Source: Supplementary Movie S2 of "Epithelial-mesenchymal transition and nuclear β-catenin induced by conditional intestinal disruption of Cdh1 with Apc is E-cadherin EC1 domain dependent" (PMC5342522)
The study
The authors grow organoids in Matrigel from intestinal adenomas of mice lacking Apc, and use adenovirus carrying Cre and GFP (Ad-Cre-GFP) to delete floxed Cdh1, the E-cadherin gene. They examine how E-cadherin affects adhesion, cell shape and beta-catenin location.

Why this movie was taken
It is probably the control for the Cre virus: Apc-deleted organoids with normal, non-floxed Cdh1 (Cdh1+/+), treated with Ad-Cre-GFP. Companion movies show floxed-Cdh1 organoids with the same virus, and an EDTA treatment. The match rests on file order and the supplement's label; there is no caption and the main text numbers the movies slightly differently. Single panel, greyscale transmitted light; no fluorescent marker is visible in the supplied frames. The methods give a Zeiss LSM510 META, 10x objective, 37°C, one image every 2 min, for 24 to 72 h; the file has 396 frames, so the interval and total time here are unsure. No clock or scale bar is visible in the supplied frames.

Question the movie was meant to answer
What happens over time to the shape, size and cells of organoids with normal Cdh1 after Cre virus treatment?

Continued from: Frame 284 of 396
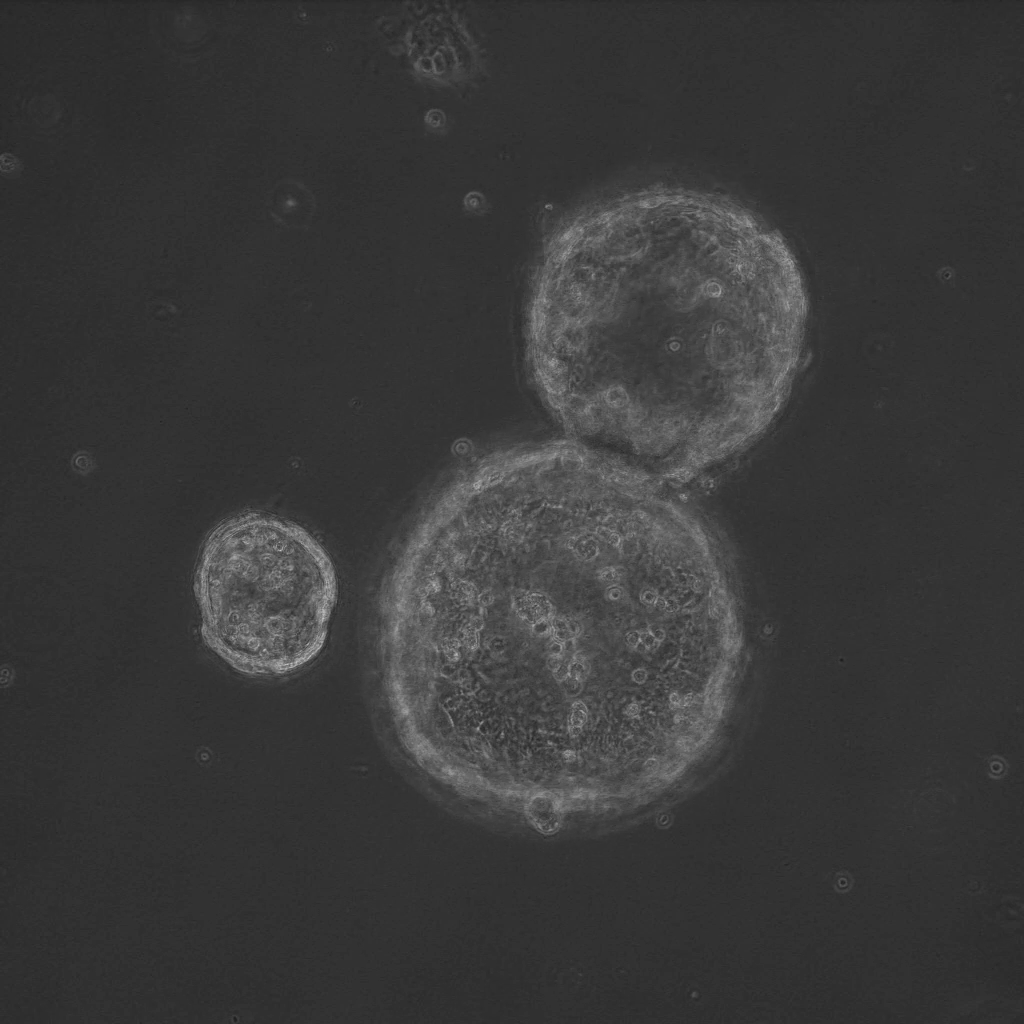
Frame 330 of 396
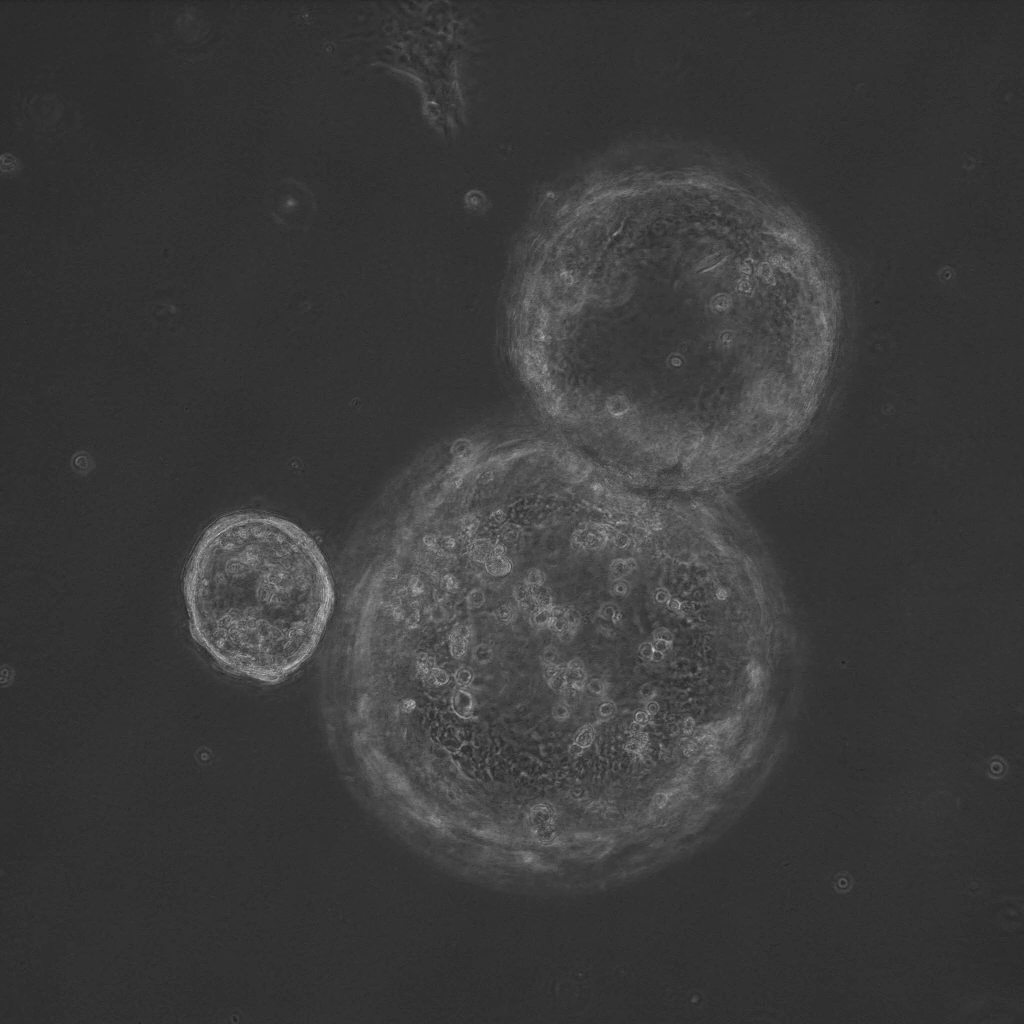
All three organoids are refilling, so the upper cyst's latest breach has closed and the largest remains sealed in its third filling phase. The largest epithelium widens steadily by about a fifth, perhaps 70% more volume if its depth followed, and the upper by a similar fraction. The small cyst gains less than a tenth, but its dented outline smooths and its wall looks thinner; this makes resealing after its second collapse likelier, with weak secretion or a slow leak limiting recovery.

Against the upper cyst the largest stays flattened, and its wall passes over the stationary outside cluster again. Its central clump loosens into two groups, and more round bodies are distinct, either newly shed or entering focus. The sheets stay cohesive, consistent with retained E-cadherin.

Separately, a flattened cell group beyond the upper organoid, present since the start, draws in a nearby round body and then spreads past it. The body slides toward the group before the visible cell edge reaches it, so the cells probably pull on it through the gel or by processes too fine to see. The group then extends a tapered process that carries the body outward again. Such traction marks adherent, motile cells; their origin is unknown, and none is seen leaving these cysts.

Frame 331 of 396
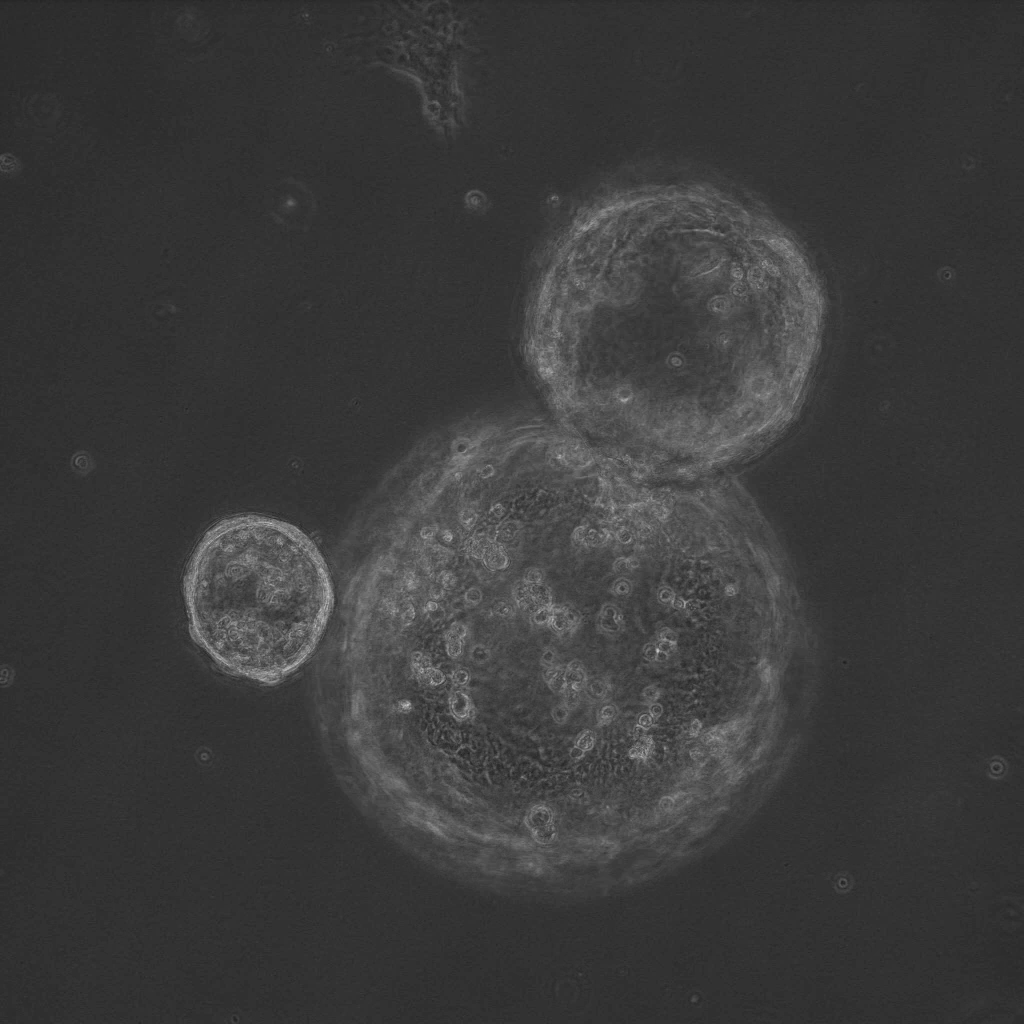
The upper cyst starts a fourth collapse, and this time its fluid may be draining into the largest cyst rather than only into the gel. In one step the upper epithelium narrows by about a tenth, losing roughly a quarter to a third of its volume if its depth followed, and a curved crease sharpens inside its far wall as tension falls. The largest widens by roughly 5%, far faster than its usual filling, and bodies near its rim move outward with the wall. Given blurred edges, its gain roughly matches the loss, as expected if a breach at their contact joined the two lumens; for similar wall tension, the smaller cyst holds higher pressure. In the same step a ragged rim of granular tissue sharpens at the contact, on the side of the largest cyst, where such a breach would lie. In cholangiocarcinoma organoids, touching epithelia can open a connection between their lumens and merge (PMC7903752). Flattening of the largest or a focus shift could mimic part of this, and the opening itself is not resolved.

This collapse comes only 47 frames after the third and from a smaller size, so a weak site at the contact explains it better than overall stretch. The small cyst is unchanged, and no cells scatter, so adhesion persists.

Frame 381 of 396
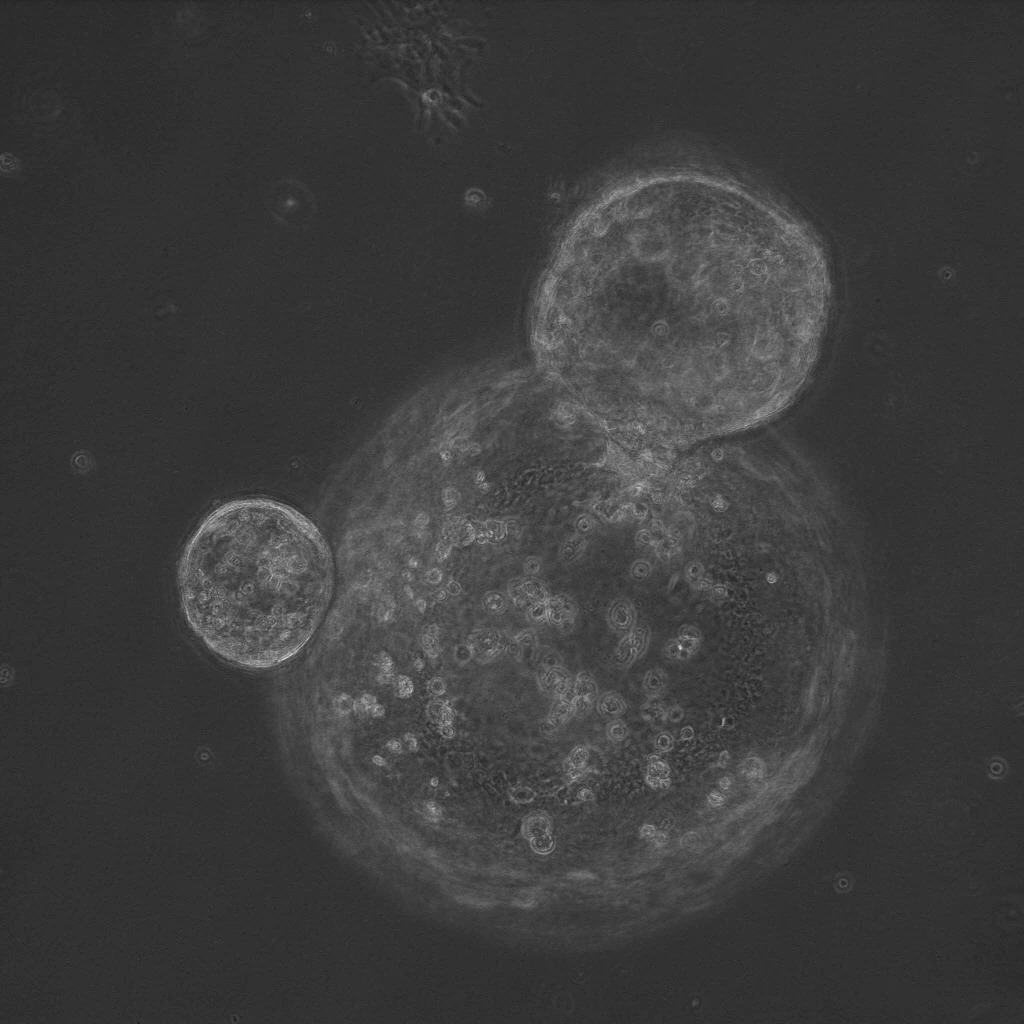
The largest cyst keeps inflating while the upper one fails to refill, which strengthens the idea that their lumens now connect. The upper narrows only a little more in the first frame step, as the largest gains a little more, then holds the same width for nearly 50 frames, whereas earlier breaches were followed by visible recovery. The largest epithelium widens steadily by about a fifth, perhaps 70% more volume if depth followed, so any opening at the contact does not leak much into the gel.

The ragged rim at the contact draws out into a tapered funnel ending in bright, granular tissue. This could be the margin of a shared opening, with fluid from the upper epithelium helping to fill the larger lumen; tethering plus a slow leak would look similar. A round body appears in the funnel midway but is not seen to pass through, so transfer of material is not shown.

The small cyst widens by about 5% and its dents round out, supporting resealing. More round bodies are distinct in the largest lumen, either shed or coming into focus, but the sheets stay cohesive. Beyond the upper cyst, the adherent cells spread from one tapered process into several short ones.

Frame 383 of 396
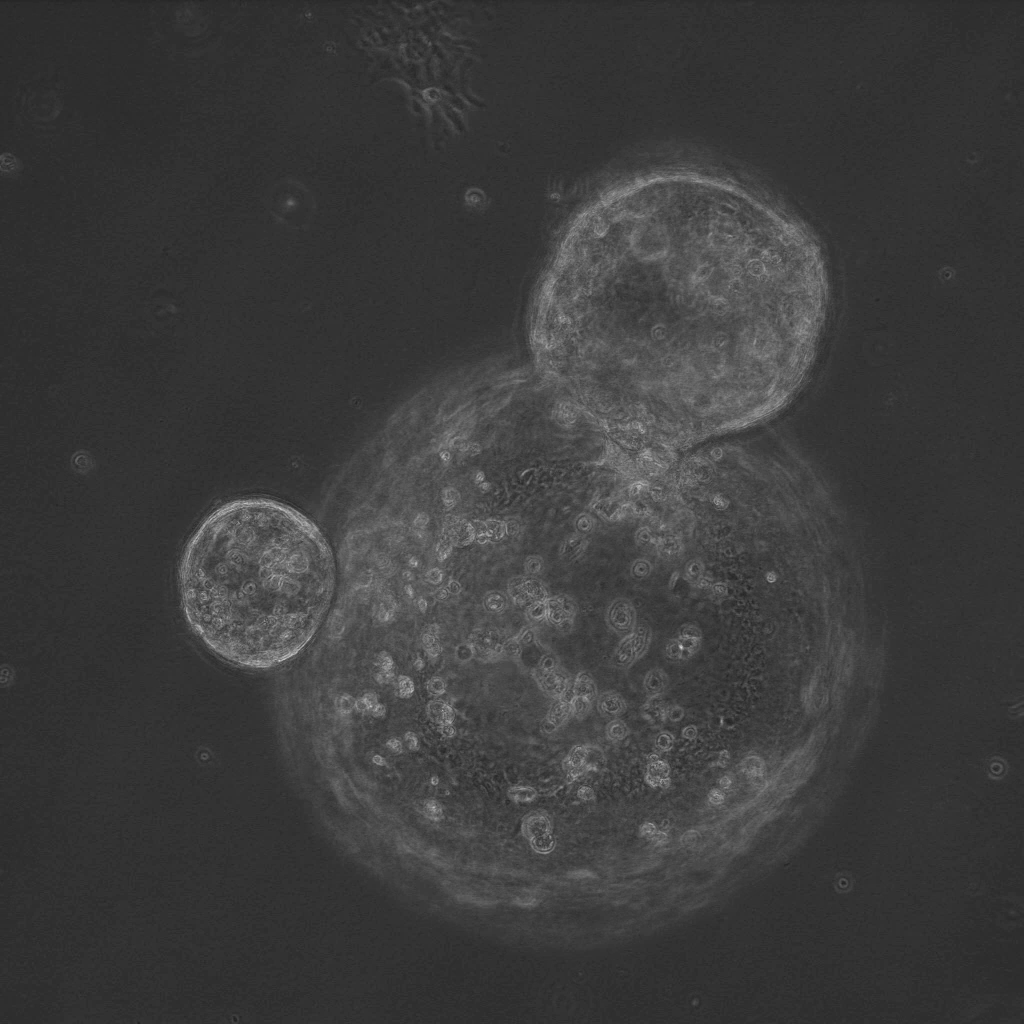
The two joined cysts stay in balance over these two frame steps. Neither the largest nor the upper epithelium changes width beyond edge blur, so neither vents, and filling is too slow to show here. The upper cyst still does not refill, and its tapered wall still ends in granular tissue at the contact. Cells and folds there shift only slightly, without visibly widening into an opening.

Round bodies in the largest lumen near this tissue keep their arrangement, which argues against a strong jet. If the lumens connect, their pressures are probably almost equal; a closed contact would look the same, so the connection remains unproven. In the upper lumen, a central body drifts slightly toward the contact and fades, but a small focus change could explain that.

The small cyst holds its volume while its round contents rearrange. All sheets remain cohesive. Beyond the upper cyst, the adherent cells push their short processes a little farther out, so their crawling is probably continuing.

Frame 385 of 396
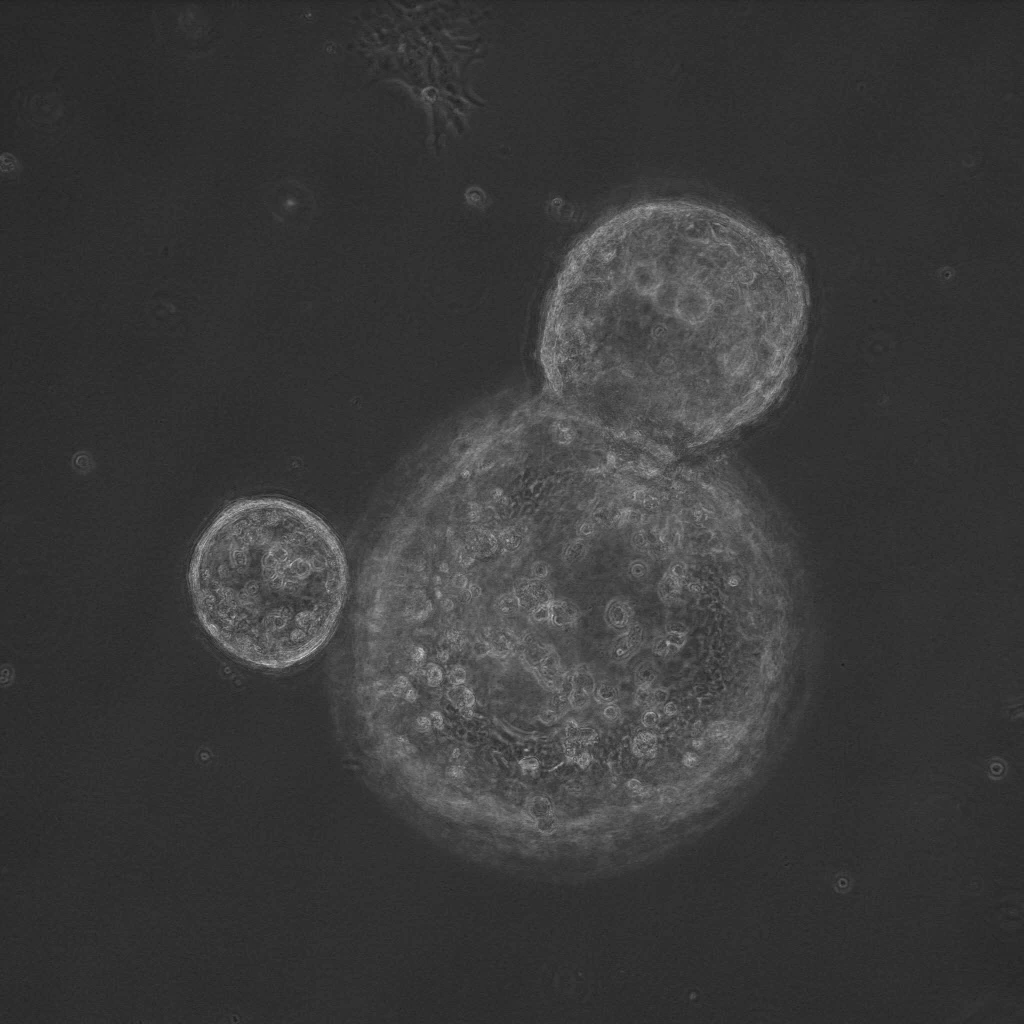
The largest cyst vents for a third time, and the upper one shrinks with it, the best evidence yet that their lumens are joined. Over two frame steps, the largest epithelium narrows by about a fifth, losing roughly half its volume if its depth followed. The upper narrows by somewhat more than a tenth, or perhaps a third of its volume. Earlier, each vented while the other stayed full; shrinking in the same two steps fits one outward breach draining a shared lumen. Two simultaneous ruptures or mechanical coupling remain possible, and no opening is visible. The largest loses clearly more in the first step than in the second, so outflow is easing as pressure and wall tension run down.

The funnel at their contact shortens into a flatter band as tension falls, and curved creases appear among the largest cyst's face-on cells. Bodies near its rim travel inward while central clumps barely move. The small cyst keeps its volume and follows the retreating wall, as gel relaxation would allow. Both shrinking sheets stay cohesive, again favouring local rupture over adhesion loss.

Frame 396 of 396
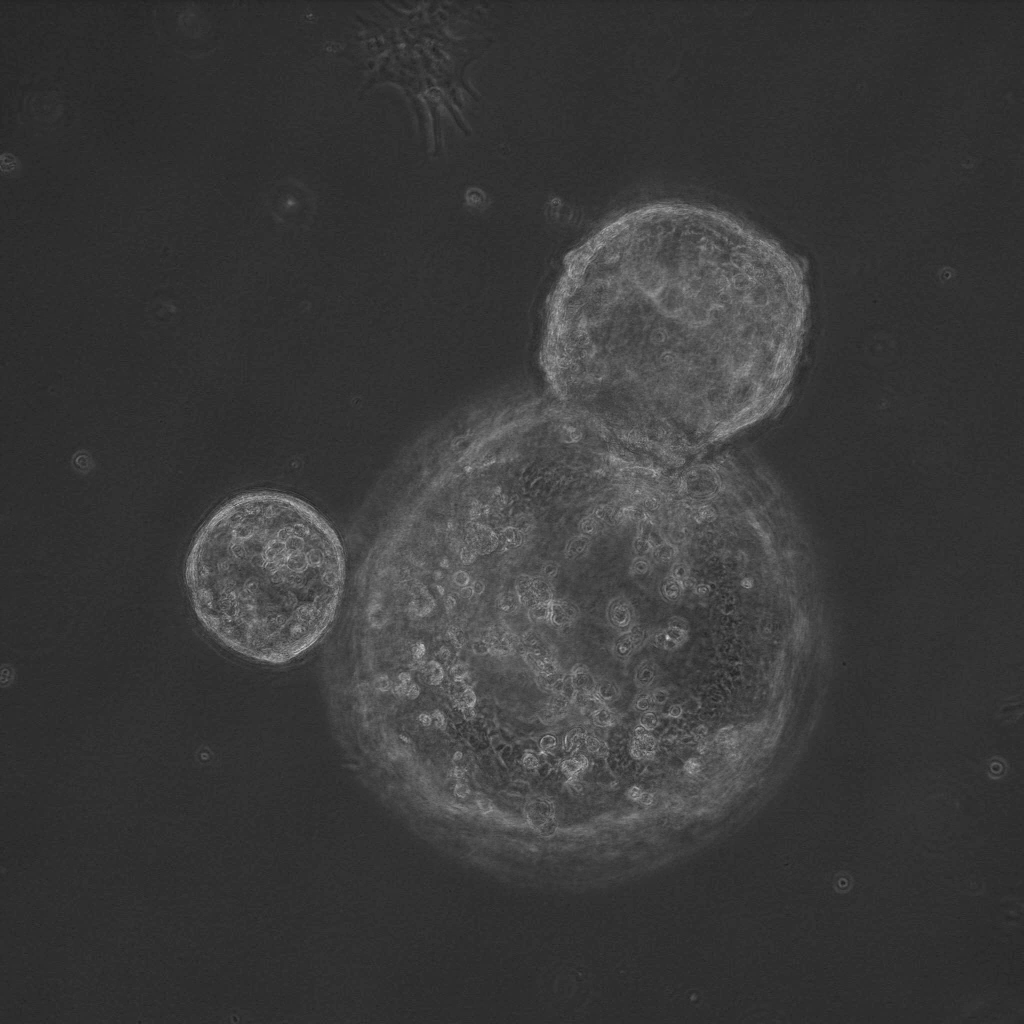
The largest cyst has resealed and begun a fourth filling phase. Its third emptying was essentially over at the start of this interval. The epithelium then widens gradually by about 5%, close to its earlier filling rate, and the curved crease among its face-on cells fades as returning fluid stretches the sheet.

The upper cyst does not refill. Its width holds while its outline becomes more angular, with small shoulders, and it tapers to the contact again, as expected of a slack wall tethered to a growing neighbour. This fits fluid draining into a shared lumen, though a separate slow leak remains possible. Two round profiles inside it fade, perhaps from a focus change.

The small cyst keeps its volume and shifts slightly away. The adherent cells extend longer, roughly parallel processes.

The movie therefore ends with all three sheets cohesive after repeated venting. If this is the Cdh1+/+ control, Cre virus has not caused visible adhesion failure, though infection itself cannot be confirmed here.

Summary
Each Apc-deficient organoid is an epithelial sheet around a fluid-filled lumen. The cells probably pump ions inward and water follows; junctions hold the pressure until a local breach opens, fluid escapes, the sheet recoils and usually reseals. No opening was seen directly, so this is inferred from slow filling and sudden shrinkage.

The smallest cyst vented at about frames 62–68 and 208–210. The upper cyst vented at 95–97, 182–184 and 281–285, refilling each time, with a smaller leak at 162–167. It collapsed again at 330–332 as the largest widened, then stopped refilling. The largest vented at 186–190, 244–248 and 383–385, and was refilling at the end. Its width still rose roughly 1.6-fold overall; the upper ended modestly wider and the small one slightly narrower. Round bodies became more numerous in the largest lumen. All three sheets stayed cohesive. The interval is unsure, so times are frame numbers.

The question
Partly. Organoids that are probably Cdh1+/+ stayed cyst-shaped, made no buds and kept continuous walls to the last frame. Their size oscillated rather than rising smoothly, and no cells visibly scattered from a sheet. Frames 1 and 396 show the retained cohesion, 97 and 385 the abrupt shrinkage, and 147 and 330 the recovery. This argues against Cre virus causing general adhesion failure. In the companion movie that is probably floxed Cdh1 with the same virus, flattened colonies and loose cells move apart, yet one cyst there also fills and collapses; so scattering, not venting, is the more telling difference. However, infection, recombination, E-cadherin and beta-catenin are all invisible here, only three organoids are seen, and genotype rests on a probable match. Whether the virus makes venting more frequent needs an untreated control.

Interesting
1. The upper and largest cysts may have fused their lumens. The upper shrank as the largest widened by a similar volume (330–332), failed to refill, then shrank with it (383–385). Other epithelial organoids fuse by opening a connection where they touch (PMC7903752). Moderate confidence; tethering plus a leak could look similar. Inject dextran into one lumen and image the contact with membrane and ZO-1 labels.

2. The epithelia repeatedly vent and heal, as cholangiocarcinoma organoids do in cycles modelled as rupture under lumen pressure (PMC7903752). I am confident of the size cycles, moderately of rupture. The upper cyst's collapses began at different sizes, so a fixed size threshold is unlikely, and the upper and largest vented within a few frames of each other (182–190), so contact may trigger rupture. Add dextran to the medium to time breaches, inhibit CFTR to slow filling, inhibit myosin to test closure, and compare touching with isolated cysts.

3. A flattened cell group beyond the upper cyst, present from the start, drew a nearby body toward itself (284–300), then spread one tapered process (330) and later several (396). They could be stromal cells, or epithelial cells that have spread. Motility and traction are fairly certain, identity unknown. Stain for vimentin, EpCAM and E-cadherin, and check GFP.

